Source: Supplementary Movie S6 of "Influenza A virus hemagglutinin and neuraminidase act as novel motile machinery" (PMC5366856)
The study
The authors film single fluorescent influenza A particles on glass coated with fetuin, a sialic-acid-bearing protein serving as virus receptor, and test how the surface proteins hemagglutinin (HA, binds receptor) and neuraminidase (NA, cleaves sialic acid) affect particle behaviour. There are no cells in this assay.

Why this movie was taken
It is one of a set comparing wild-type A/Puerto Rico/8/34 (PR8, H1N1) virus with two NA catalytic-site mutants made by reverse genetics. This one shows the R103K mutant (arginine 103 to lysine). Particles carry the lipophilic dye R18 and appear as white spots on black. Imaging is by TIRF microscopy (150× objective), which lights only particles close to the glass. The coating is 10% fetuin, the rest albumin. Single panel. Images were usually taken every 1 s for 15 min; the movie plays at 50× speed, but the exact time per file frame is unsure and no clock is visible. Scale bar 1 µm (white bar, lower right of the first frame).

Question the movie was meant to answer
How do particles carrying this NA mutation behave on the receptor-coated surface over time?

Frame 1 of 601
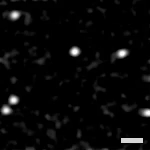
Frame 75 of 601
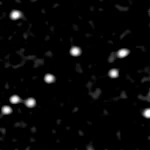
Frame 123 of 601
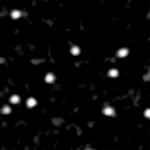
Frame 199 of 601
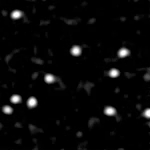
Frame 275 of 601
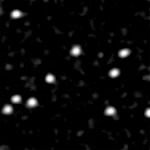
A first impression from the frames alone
R103K virions accumulate and stay fixed, unlike the other catalytic mutant in the set. Seen: occupied sites rise from six to thirteen, the six originals are still present at the end, and displacements are mostly small and shared. From the earlier tracking notes, R278K and wild-type particles in companion movies often strayed more than 0.5 µm, whereas no fully visible R103K track strayed more than 0.2 µm. Inference: two mutations of the NA catalytic site need not have the same effect on motion. R103K may lower cleavage below a threshold for motion, reduce NA incorporation, or change NA binding to sialic acid. Each virus is one small field, so the contrast is tentative.

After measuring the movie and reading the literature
One neuraminidase mutant of influenza virus stays put
Influenza particles with the R103K neuraminidase mutation almost all stay where they land on a receptor-coated surface, while wild-type and R278K particles often wander, exactly as the source paper itself reports and plots.

Influenza virus holds on to sialic acid through many weak hemagglutinin bonds, and neuraminidase cuts sialic acid so that the particle can shift. The first reader saw that R103K particles land and stay, whereas those of the other catalytic mutant, R278K, wander. This is right for nearly all particles, and the source paper already reports it. The cause cannot be tested in these movies.

In the one R103K movie, the six original particles (one at the edge) were tracked in every decoded frame, and occupied sites rose from 6 to 13. All 12 fully visible long-lived particles were present at the end, and none moved more than 0.2 µm after drift correction. The same tracker found excursions above 0.2 µm in 19 of 29 R278K tracks and 15 of 24 wild-type tracks, and in 0 of 10 zanamivir-treated ones (radius 0.8 µm). R103K thus resembles virus with blocked neuraminidase, though that control is a different strain. The difference is not in every particle: about a third of R278K and wild-type tracks also stayed within 0.2 µm, and median displacement differs far less than the mean.

Some measurements go against "fixed". One R103K particle dimmed around frames 573-589 and came back 0.14 µm away while its neighbours did not move; its raw net shift of 0.21 µm slightly exceeds the reader's limit. Another site flickered at least five times between frames 255 and 475 without lasting attachment. Partial detachment, failed landing, or loss and replacement would look the same.

The paper states that R103K "did not exhibit any movement" and "was markedly different from the NA R278K virus". Figure 3b-d plots the contrast, with 50 particles per virus in the quantitative panels, which answers the reader's worry about one small field.

Of the reader's three causes, the paper's data favour lower neuraminidase incorporation: total activity is nearly equal in the mutants (31.5% and 35.4%) but expression is 40.6% against 83.2%, visible in the blot. A bulk-activity threshold would have to be very sharp. Altered sialic acid binding is untested. That both activity and density matter is inferred from two mutants. R103K alone was grown with bacterial sialidase, an untested confound.

The nearest independent work that I opened shows neuraminidase-driven rolling on fetuin sensors, only marginal with a low-activity neuraminidase (PMC6107293). Little is left as new: counts of staying particles and two unstable sites.

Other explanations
1. A bulk cleavage threshold between 35.4% and 31.5% of wild type: not excluded, needs a very sharp threshold; 12%.
2. Preparation effect: R103K alone was rescued and grown with C. perfringens sialidase, which could alter virion sialic acid or leave residual enzyme that inflates the measured activity. Possible, untested, no direct evidence; 15%.
3. Altered NA binding to sialic acid, the reader's third option: no data for or against; 5%.
4. Artefact of field choice, drift or tracking: 3%. Drift is small and shared, the tracker finds motion in S4 and S5, and the paper analysed 50 particles per virus.

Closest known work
PMC5366856 (source, opened): the same finding, movies and contrast with more particles. What is left beyond it: a count of long-lived particles that stay and two minor unstable sites, none of it a new result.
PMC6107293 (opened, rolling section and model read): NA activity drives IAV rolling on fetuin-coated sensors, and low-activity NA (WSN) rolls only marginally; binding is virtually irreversible with inhibitor. Same principle; differs in using ensemble biolayer interferometry and other NAs, not R103K or single particles.
PMC5752937 (opened, search terms had no match; abstract only): influenza C motility on receptor-fixed glass; different virus.
PMC10214370 (not opened, start of abstract): receptor-density gradients.

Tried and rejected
Drift as the source of apparent contrast: rejected by common-mode correction. Linking radius hiding long jumps: three radii tried, the R103K excursion counts do not change. Long-track filter hiding visitors: tested; it hides one R103K site (five short tracks), so "every particle stays" is rejected. Double count as the 14th spot: rejected. Repeated frames: none among decoded frames. Absolute diffusion coefficients not compared with the paper because time per file frame is unsure. Only every second frame was decoded for S4-S6.

